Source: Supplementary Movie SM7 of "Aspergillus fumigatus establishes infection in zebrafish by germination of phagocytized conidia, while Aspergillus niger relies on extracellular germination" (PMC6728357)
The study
The authors inject fungal spores (conidia) into the hindbrain ventricle of zebrafish embryos about 28-30 hours after fertilization. They compare the two species, and mutants lacking the cell wall sugar galactofuranose, in how infection develops and how macrophages and neutrophils interact with the fungus.

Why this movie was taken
It follows neutrophils in an embryo infected with the A. niger ΔugmA mutant, which lacks an enzyme needed to make galactofuranose. The standard dose is 150 conidia. Green should be neutrophils (mpx:GFP line) and red the fluorescent fungus; this is inferred from the caption and methods, as the frames carry no colour labels. It is a single panel, confocal fluorescence over a transmitted-light image of the anaesthetised, agarose-embedded embryo. The printed clock (hh:mm, taken as time post infection) runs from 04:00 to 17:30. No scale bar or frame interval is given.

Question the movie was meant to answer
How do neutrophils behave in relation to the mutant fungus over this period, and does the fungus itself change?

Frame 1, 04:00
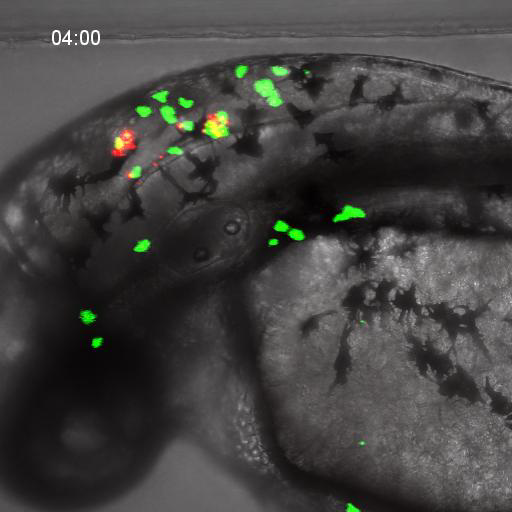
An innate immune system working alone is confronting a cell-wall mutant fungus, since a zebrafish embryo about a day and a half old has no functional adaptive immunity. Conidia of A. niger ΔugmA, which cannot make galactofuranose, were placed in the hindbrain ventricle, the fluid-filled space above the ear vesicle with its two otoliths. In other infections, neutrophils crawl through tissue toward chemoattractants from microbes, damaged cells and macrophages, then engulf the target or attack it with oxidants and granule proteins. Losing galactofuranose may expose other wall sugars or change how conidia stick together and to host cells, so the film tests whether neutrophils engage this fungus and whether it germinates.

By 4 h, recruitment is well under way: about a dozen mpx:GFP neutrophils lie in and around the dorsal hindbrain, while others remain behind the ear along the yolk margin and near the eye. The fungus sits mainly in two compact clusters with a few scattered specks, and shows no filaments, so no hyphal growth is evident. Neutrophil signal overlaps much of the cluster nearer the trunk and part of the one nearer the front of the head, suggesting contact or uptake, though overlap in depth could look the same. Macrophages are unlabelled and probably hold some of these conidia.

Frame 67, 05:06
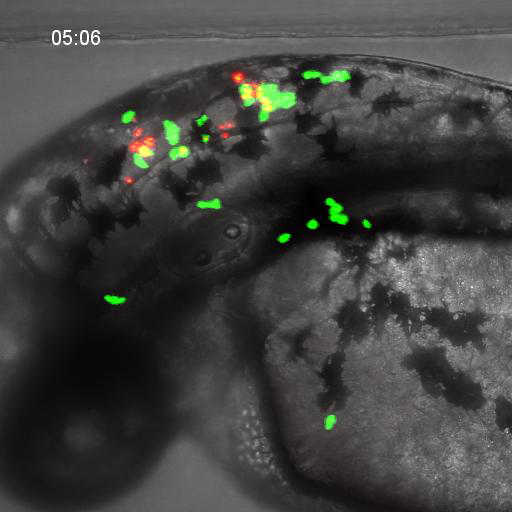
Neutrophils are now gathering on the fungus at the trunkward focus, in what looks like a small swarm. At 04:00 a knot of neutrophils lay just dorsal to this conidial cluster. Over the next half hour they made contact, and by 04:44 both had merged into one mass that persists to 05:06. The conidia shifted dorsally and trunkward with it, so they were probably carried inside or between motile phagocytes. In other infections, engaged neutrophils release leukotriene B4 that draws in more, which could be happening here.

The front cluster gets looser, briefer attention: neutrophils overlap it, leave and return, and its conidia spread into several spots. One fungal clump with no neutrophil signal travels along the roof to the trunkward mass, perhaps inside an unlabelled macrophage. Other neutrophils keep patrolling around the ear and yolk margin. The conidia are being redistributed, with no hyphae and no clear loss of fungal signal.

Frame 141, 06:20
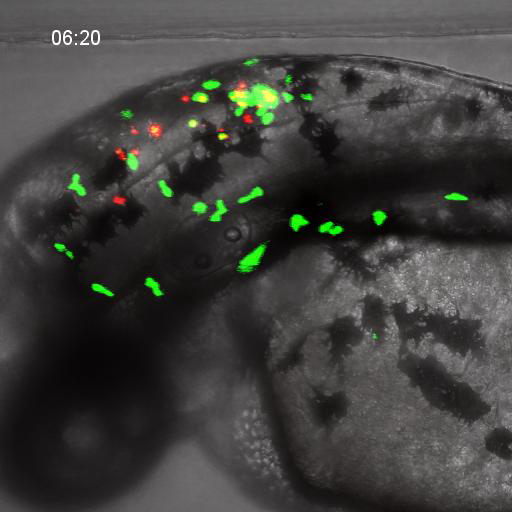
The neutrophil response is now growing mainly by new supply, with many more mpx:GFP cells in the head than at 05:06. Neutrophils built up behind the ear until about 05:56, then spread forward around the ear and toward the eye. Some crossed the yolk, and one left a dotted track at 05:32 that suggests fast transport in blood. Many of the newcomers patrol without touching conidia, so the recruiting signal probably spreads well beyond the fungus.

The trunkward swarm has held its place for over an hour, with neutrophils packed around conidia and others arriving or leaving at its edge. The clump along the roof dims from about 05:16 but is bright again by 05:36, so it had left focus rather than been killed. A bare clump, probably the same one, lies at the swarm's forward edge at 05:48 and merges with it by about 05:56, so the swarm's target is still being enlarged by cells without mpx:GFP. Toward the front, small rounded neutrophils overlap single conidial spots, which suggests uptake, as the loose cluster scatters further. A stationary pair of spots between the clusters was touched briefly around 05:18, and a neutrophil covers part of it by 06:20. There are still no hyphae.

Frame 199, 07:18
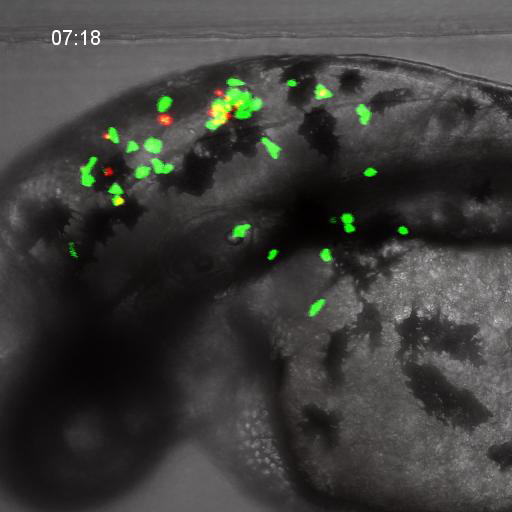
The neutrophils are now concentrating on the infected dorsal hindbrain. Another group of mpx:GFP cells collects behind the ear by 06:48, then thins by 07:00, and the cells near the eye also dwindle. By 07:18 a loose band of neutrophils surrounds the scattered conidia toward the front, although individual cells could not all be followed.

The trunkward swarm is still packed and has crept slightly forward. Small conidia-bearing neutrophils just ahead of it at 06:20 close on it by 06:48, and their fungal spots are no longer separate by 07:00, so the swarm probably gathered in already engulfed conidia. Traffic may also run outward: at 07:18 one neutrophil overlapping fungal signal lies trunkward of the swarm.

Toward the front, contact stays intermittent. One clump is covered around 06:48, then exposed again and still bright, so brief contact did not clear it. Another spot is overlapped by a neutrophil for about half an hour, from 06:32 to 07:00, then lies bare by 07:04 to 07:08, so even a longer hold can end with the fungus still visible. A spot that stays put throughout is overlapped only briefly, around 06:28 and again near 07:18. There are still no hyphae, so containment is clearer than killing.

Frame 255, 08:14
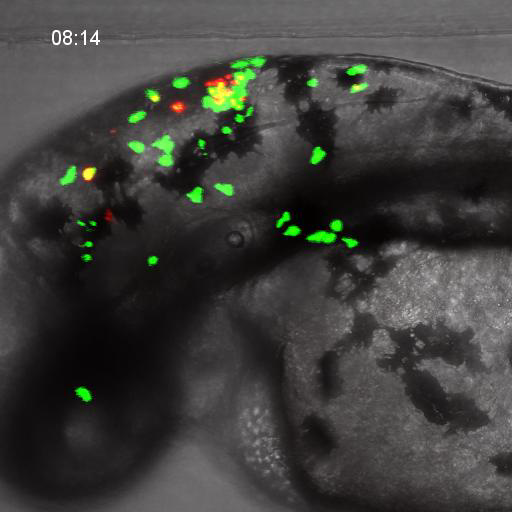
The neutrophils are splitting into long-term holders of fungus and mobile cells that keep sampling it. Near the front of the hindbrain, one rounded mpx:GFP cell has overlapped a bright fungal spot almost in place since 07:28, probably a neutrophil that has engulfed conidia and stopped. Trunkward of the swarm, a conidia-bearing neutrophil instead moves out until 07:36, back toward the swarm by 07:56, then out again, so carrying fungus does not stop it crawling.

Neutrophils crowd the clump ahead of the swarm from 07:28 and, by 07:56, bridge the gap to the swarm. Yet the clump is bare and bright again at 08:14, so even group contact did not remove it. The swarm persists, but its neutrophils now lie more trunkward, exposing conidia on the forward dorsal edge; some of these may sit in unlabelled macrophages.

The yolk has emptied of neutrophils, while a fresh group gathers behind the ear, suggesting continued recruitment. No hyphae are visible.

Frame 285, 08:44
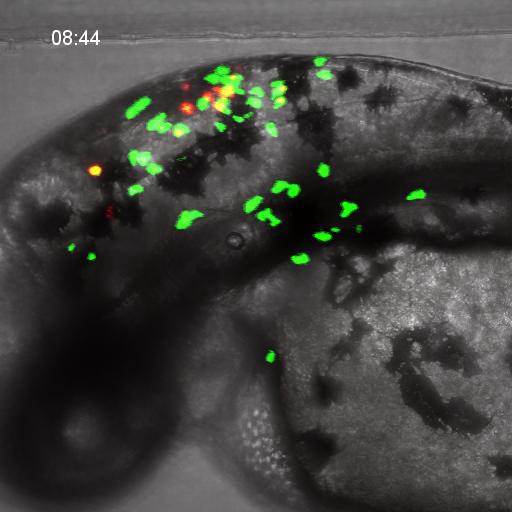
The trunkward swarm is loosening while recruitment continues, so its neutrophils are probably turning over rather than losing interest in the fungus. They stay packed around the conidia until about 08:28, then lie in smaller groups, many just trunkward and ventral; neutrophils overlap nearly nine tenths of the core's fungal signal at 08:20 but under half by 08:46. In other tissues, swarming neutrophils disperse when they become desensitised to their own attractants, or when macrophages screen the target; in zebrafish wounds, Cxcr1 desensitisation limits clustering while Cxcr2 supports dispersal [PMC6856356]. Any of these could apply here.

Some fungus is probably leaving with them: two conidia-bearing neutrophils now sit just trunkward of the core, though one may be the earlier wanderer returning. Ahead of the swarm, another carrier drops ventrally, then creeps back toward the trunk. The clump there is overlapped again at 08:20 but bare by 08:28, another failed capture. The stationary holder near the front still keeps its spot.

Neutrophils behind the ear disperse dorsally and forward above it, supplying more cells. A row of mpx:GFP dots crosses the yolk at 08:36 and is gone two minutes later, as expected of fast transport in blood, and a cell stays at the yolk's front edge at 08:44. There are still no hyphae.

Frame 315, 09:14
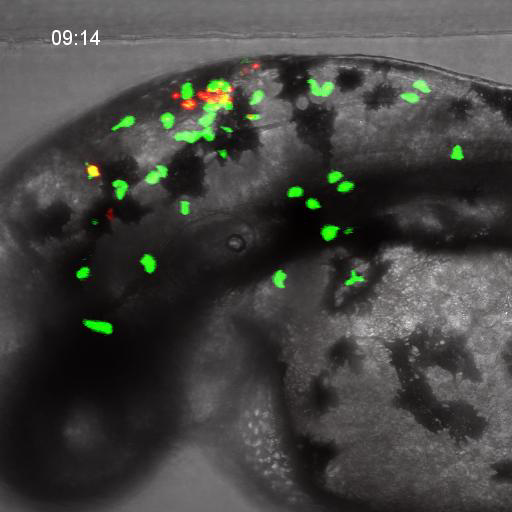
Neutrophils are now leaving the trunkward focus as well as visiting it, so the swarm is becoming a site of exchange. They press against the conidia again around 08:54 to 09:00, then withdraw until much of the fungal core is bare at 09:04 to 09:08. By 09:14 several regroup on its trunkward and ventral sides. Meanwhile a few cells string out along the dorsal trunk, well beyond the fungus. In zebrafish wounds, neutrophils often migrate away while still alive, and these may be doing the same.

Some fungus is being carried forward too. The carrier just ahead of the core turns away from it after 08:54 and crawls toward the front of the hindbrain with its fungal signal, reaching the stationary front holder by 09:04. It then blurs and is lost by 09:08, probably by moving out of focus. One conidia-bearing neutrophil trunkward of the core appears to turn back toward it by 09:14. Another neutrophil crawls from above the ear toward the eye, and the one on the yolk climbs trunkward, so many cells are not homing to the fungus.

The core and the clump ahead remain bright after repeated contact, without hyphae: growth is still not evident, but neither is clearance.

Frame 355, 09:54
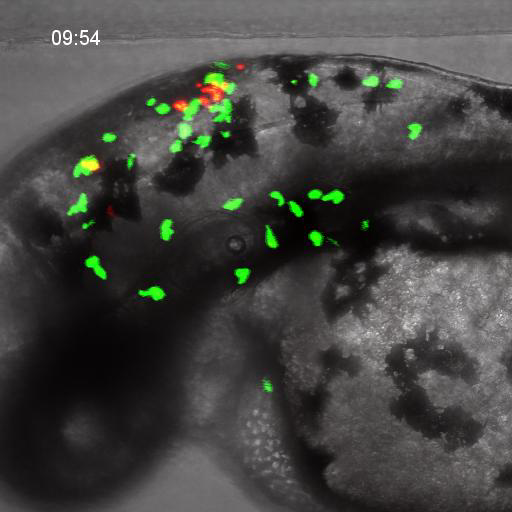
The neutrophils keep renewing the swarm in waves, so the fungal core is still attracting cells even though individual contacts end. They overlap parts of the core and, at 09:28, the edge of the clump ahead. By 09:34 several lie trunkward instead, and much of the core is bare until a new group packs against its ventral side by 09:54. Both core and clump remain bright.

One conidia-bearing neutrophil ranges along the dorsal hindbrain trunkward of the core from 09:34, turns back by about 09:44 and lies over a dark pigment cell at 09:50. There both its signals break up, and by 09:54 it cannot be found, so pigment or depth probably hides it and loss of cargo need not be invoked. Toward the front, neutrophils gather beside the stationary holder from 09:28, and one presses against it at 09:54; they may be responding to signals from that cell or its conidia.

Supply continues: elongated neutrophils crowd above the ear around 09:34 to 09:40, then spread. Near the heart, one cell appears striped at 09:54, as expected if blood flow or heartbeat moves it during the scan. There are still no hyphae.

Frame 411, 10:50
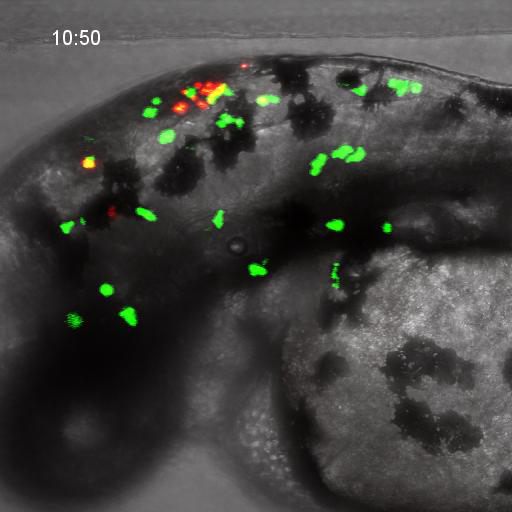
Neutrophil occupancy at the trunkward focus is falling even as fresh cells arrive, so the response is probably shifting from packing around conidia to intermittent sampling. The crowd on its ventral side at 09:54 breaks up by about 10:04 to 10:12. Individual cells then overlap changing parts of the core, most clearly its trunkward edge at 10:50, while the core and the clump ahead remain bright.

One neutrophil now appears to carry conidia much of the way across the dorsal hindbrain. A visitor presses onto the front holder from 09:58 to 10:02; by 10:04 a neutrophil with fungal signal lies just ventral to the holder. It crawls trunkward between the two foci at 10:22, lies ventral to the core at 10:40 and has climbed to its trunkward side by 10:50. It is faint around 10:32, so its identity is probable rather than certain. The holder's fungal spot is no smaller afterward, so the visitor may have brought its own cargo rather than taken a share. The holder remains a compact cell almost filled by fungal signal.

From about 10:22, neutrophils behind the ear climb dorsally; three line up there at 10:50, while others collect on the dorsal trunk. A dotted streak at the yolk margin suggests a cell moving quickly in blood. There are still no hyphae.

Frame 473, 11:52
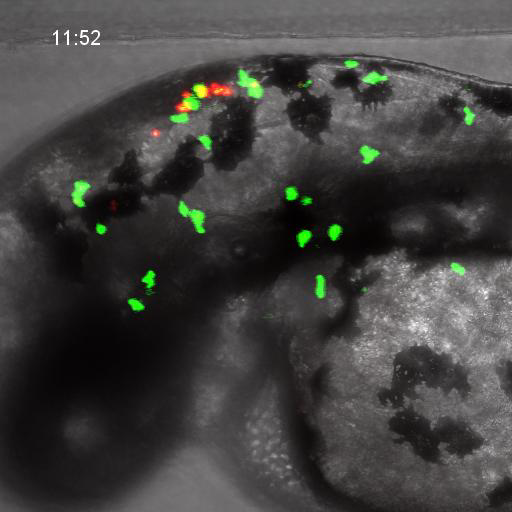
The neutrophils keep sampling the conidia, but one apparently stable capture has now ended or left view. The front holder keeps its bright fungal spot until about 11:28, although mpx:GFP overlap with it weakens from about 11:10. At 11:30 to 11:32 only a dim blur remains there, with mpx:GFP cells alongside, and by 11:42 it is hardly detectable. The holder may have died, released its cargo or left the focal plane, and the blurring favours a change of depth; one lost spot is not proof of killing.

At the trunkward focus, conidia are largely bare at 11:20 to 11:32, then two neutrophils overlap the core again by 11:52. A fungal spot creeps forward and ventrally from its edge with a neutrophil against it from 11:28 to about 11:42, then stops and lies bare once that cell leaves. The neutrophil may have pushed or carried it, or an unlabelled macrophage may have held it throughout. In other zebrafish infections, neutrophils hand engulfed conidia to macrophages [PMC6746390], so a handover is possible but not seen. Just trunkward, neutrophils still overlap conidia.

Other cells bunch between the foci around 11:00 without visible fungus there, then disperse. The trio behind the ear turns ventrally instead of homing, while neutrophils crossing the yolk suggest continued supply. There are still no hyphae.

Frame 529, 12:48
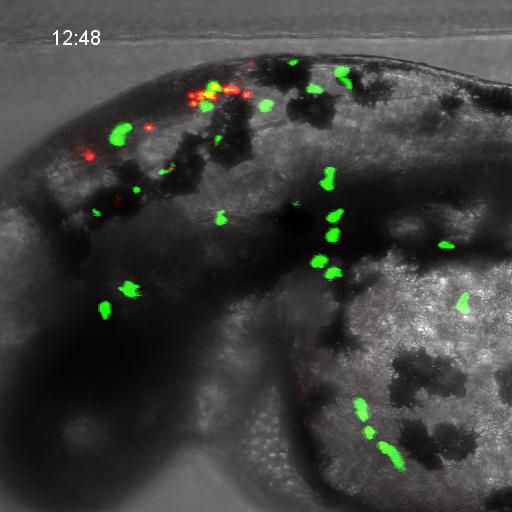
The conidia are still being moved between cells and depths rather than cleared. Toward the front, a fungal patch without neutrophil signal appears blurred at 12:28 and sharpens into a bright spot by 12:48, as expected if it rises into focus, perhaps inside an unlabelled macrophage. It may be the spot lost around 11:30, so that loss is now weaker evidence for killing.

One conidia-bearing neutrophil travels from the dorsal trunk toward the core between about 12:04 and 12:22. By 12:24 it is no longer separate from the neutrophils and conidia at the core's trunkward, dorsal edge, so it may have brought its cargo there. Other neutrophils press against the core's ventral side at 12:28, then soon thin to one or two, leaving the core bright. The lone spot ahead is touched at 12:26 to 12:28, then bare again.

Five neutrophils line up behind the ear by 12:48, probably following a vessel or tissue boundary. A row on the yolk could be several cells or one caught repeatedly while moving fast. There are still no hyphae.

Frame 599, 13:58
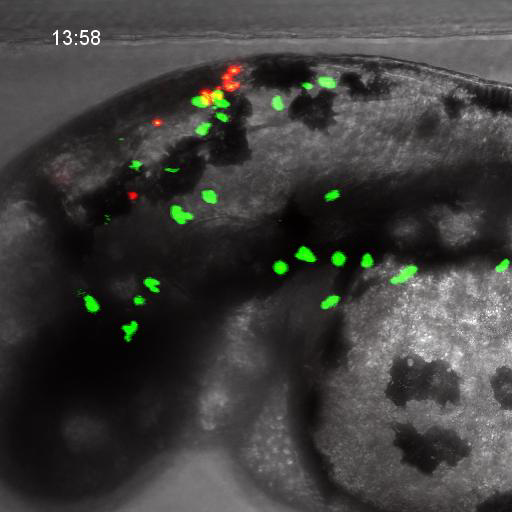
The trunkward conidial focus is being reshaped as neutrophils come and go, so containment here is active rather than a static plug. Its trunkward arm, stretched along the roof at 12:48, swings dorsally and forward and stands more upright by 13:58. That arm has little neutrophil signal, so unlabelled macrophages may be moving it, though tissue movement could contribute. Neutrophils overlap the middle most heavily at 13:46, then gather ventrally.

The lone spot ahead is met by one neutrophil at 13:24 and two at 13:36, yet is bare and bright by 13:46, another contact without clearance. Other neutrophils overlapping fungal signal appear toward the front at 13:32 and 13:44, so carriage continues.

The front spot is overlapped by a neutrophil at 12:56, then blurs by 13:12, which fits conidia moving in depth. Ventral to it, the spot that has hardly moved for hours brightens by 13:28. It had dimmed as pigment darkened over it and recovers as that darkness eases, so melanophore screening explains its fading better than killing does.

The line behind the ear breaks up, and by 13:58 neutrophils are spread along the yolk's dorsal edge. The yolk row vanished by 13:00, favouring fast transport. There are still no hyphae.

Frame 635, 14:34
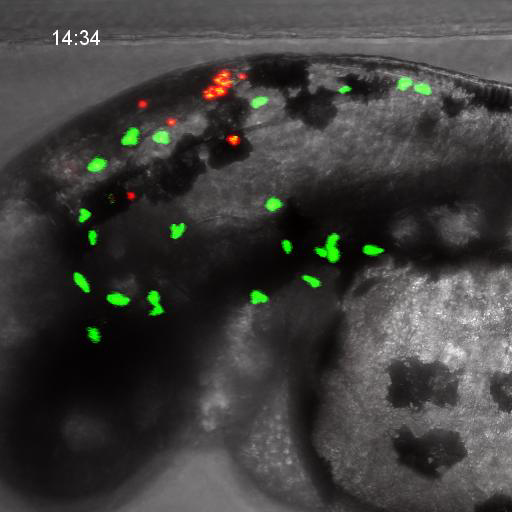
Fungus is now being carried out of the trunkward focus as neutrophils abandon it, so breakup of the core and loss of neutrophil interest are coinciding. Neutrophils overlap the core at 14:04 and bunch on its forward side at 14:10, then thin to one at its ventral edge by 14:16. A conidial clump stands out at that edge from about 14:08 and moves steadily ventrally from 14:22 to 14:34. Neutrophil signal touches or overlaps it repeatedly until 14:26; from 14:28 it travels with no more mpx:GFP signal than the bare core has. An unlabelled macrophage is therefore the likelier carrier by 14:34. In other zebrafish infections, neutrophils pass conidia to macrophages, though within the first hours [PMC6746390]; here the earlier contact could be such a handover or simple crowding.

The lone spot ahead is touched at 14:04 and is bare again by 14:10. Dorsal to it, another spot appears beside a neutrophil at 14:22, dims, then returns without one, probably shifting in depth. Toward the front, a conidia-bearing neutrophil is visible at 14:10 and one farther ventrally at 14:22; they may be the same cell.

By 14:34 neutrophils stretch from the front of the hindbrain to the eye, while the core is almost bare but still bright. There are still no hyphae.

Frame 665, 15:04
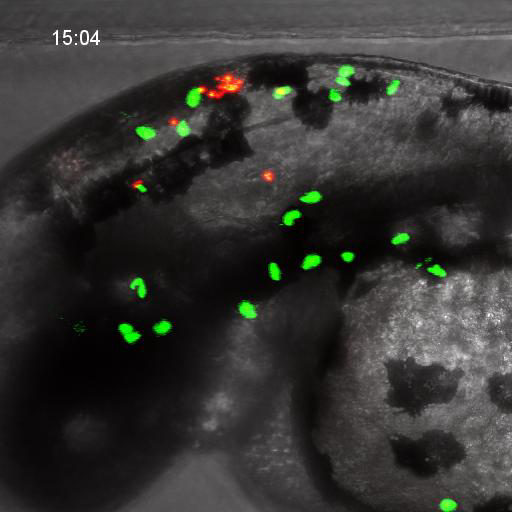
Phagocytes are now carrying conidia through the hindbrain by what look like two routes. The clump that left the trunkward focus keeps moving ventrally and trunkward until 15:04, in step with no mpx:GFP cell. It stays bare after crossing out of the pigment into clear tissue, which favours an unlabelled macrophage over a screened neutrophil as its carrier. Meanwhile a neutrophil with overlapping fungal signal, faint toward the front at 14:40, crosses trunkward by 14:48 and lies behind the core by 15:04; this is probably one cell, dimmed while it passes beneath pigment.

The core is mostly bare until a neutrophil reaches its forward edge at 15:04. The lone spot ahead keeps its place, and a neutrophil lies against it at 15:04, when another touches the spot nearest the front. The spot dorsal to the lone one has a neutrophil beside it at 14:48, stays put until 14:56, then blurs and is lost by 15:00, probably leaving focus. Conidia that no phagocyte visibly moves thus stay where they are.

Neutrophils crowd beside the eye around 14:40 to 14:48, where no fungus is visible, then thin out, so this was not local capture. There are still no hyphae.

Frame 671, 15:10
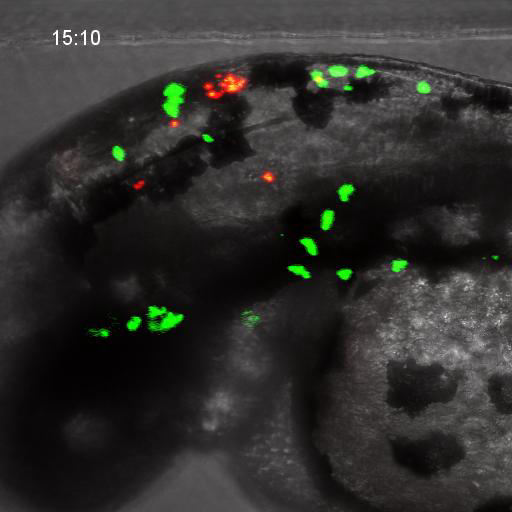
The neutrophils touch conidia for only a few minutes before letting go, so contact here looks more like sampling than capture. The cell that reached the core's forward edge overlaps it at 15:06, is free again by 15:08, and by 15:10 two neutrophils are pressed together farther forward, just dorsal to a small fungal spot. The spot nearest the front is likewise covered at 15:06 and bare by 15:08. Core and spots remain bright, without hyphae.

The conidia-bearing neutrophil behind the core is lost at 15:06, and a similar cell joins the dorsal trunk group by 15:10. If it is the same one, fungus is being carried farther trunkward.

The ventral clump has stopped, still without mpx:GFP signal. Behind the ear, one neutrophil climbs dorsally while another descends, which suggests guidance by a vessel or tissue boundary rather than one shared attractant gradient. Others bunch again beside the eye, where no fungus is visible.

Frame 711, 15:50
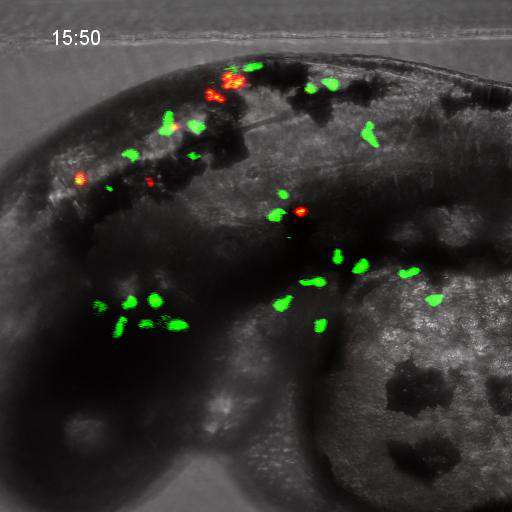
Unlabelled phagocytes still appear to be dispersing conidia, and neutrophils are now following. The ventral clump's halt was only a pause: after 15:16 it moves steadily ventrally and trunkward without mpx:GFP signal, which still favours a macrophage carrier. A neutrophil just behind the core at 15:36 seems to crawl the same way by 15:44, and two lie close to the clump at 15:50, perhaps drawn by its carrier or conidia.

The conidia-bearing neutrophil on the dorsal trunk moves farther out until about 15:24, then apparently returns by 15:44, so carriage reverses. Neutrophils cover the core's forward side at 15:16 and 15:30, baring it between, and by 15:50 that side stands apart from the main mass.

Toward the front, one neutrophil overlaps a spot that had been bare. The blurred frontmost patch brightens in place at 15:46 to 15:48, just after a neutrophil crawls away from it, and is a sharp bright spot by 15:50. That favours conidia rising into focus over fresh uptake by that neutrophil. There are still no hyphae.

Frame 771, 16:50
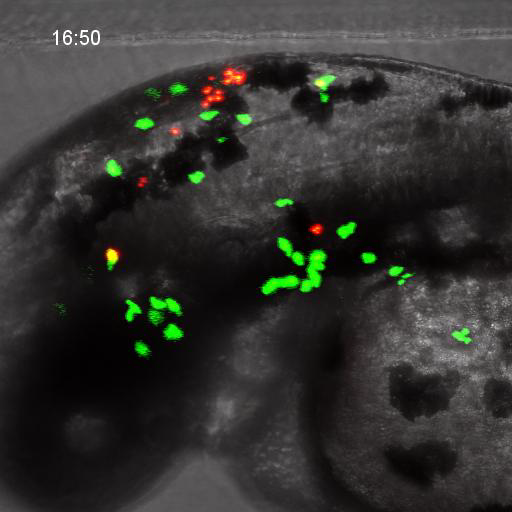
Neutrophils are now both gathering near dispersed conidia and carrying some away. The frontmost bright spot overlaps mpx:GFP signal at 15:52 and moves ventrally. From 15:58 to 16:14 only a faint fungal spot shows, against dark pigment; at 16:16 a neutrophil heavily overlapping fungus emerges just ventral to it and crawls toward the eye. This is probably one conidia-bearing neutrophil passing beneath a melanophore, which also warns that mpx:GFP can vanish under pigment while fungal signal stays visible. A second conidia-bearing neutrophil is clear on the dorsal trunk at 16:40 and 16:50.

The ventral clump has been slowing since about 15:50 and has nearly stopped by 16:20, still without mpx:GFP signal. One of the neutrophils that approached it settles just dorsal and forward of it from about 15:58 and hardly moves for the rest of this interval. Later others accumulate ventral to the clump and form a chain by 16:50. They may be responding to its carrier, probably a macrophage, but none overlaps it, and this is also their supply route by the yolk margin.

The core is touched at 16:00 and 16:30, then bare; its forward side separates into small round spots. A spot farther forward, overlapped until 16:10, is exposed again by 16:20, so contact still does not ensure removal. There are still no hyphae.

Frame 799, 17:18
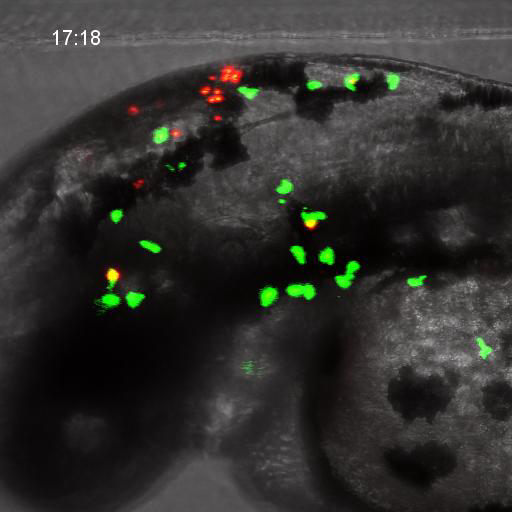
Neutrophils have now reached the travelling conidia they were gathering near, so escape from the core is not escape from neutrophil surveillance. The ventral clump has almost stopped. The neutrophil parked beside it since about 15:58 breaks into beads of mpx:GFP signal that extend toward the clump between 16:58 and 17:16. These may be a thin, partly pigment-hidden extension touching the clump's carrier, or pieces of a dying cell. From the other side, a neutrophil at the top of the chain climbs to the clump's edge at 17:12, and by 17:18 it caps the clump dorsally with overlapping signal. This may be contact with an unlabelled macrophage carrier or the start of a handover; overlap in depth remains possible.

The carrier near the eye slows, keeps its conidia and is briefly touched by another neutrophil at 17:04. Others leave their bunch by the eye, and two sit just ventral to the carrier by 17:18. The dorsal-trunk carrier moves trunkward until about 17:00, then hovers among other neutrophils.

The core is only briefly touched, and a small bare spot separates ventrally from it. A forward blur sharpens into a spot, probably rising into focus. There are still no hyphae and no clear clearance.

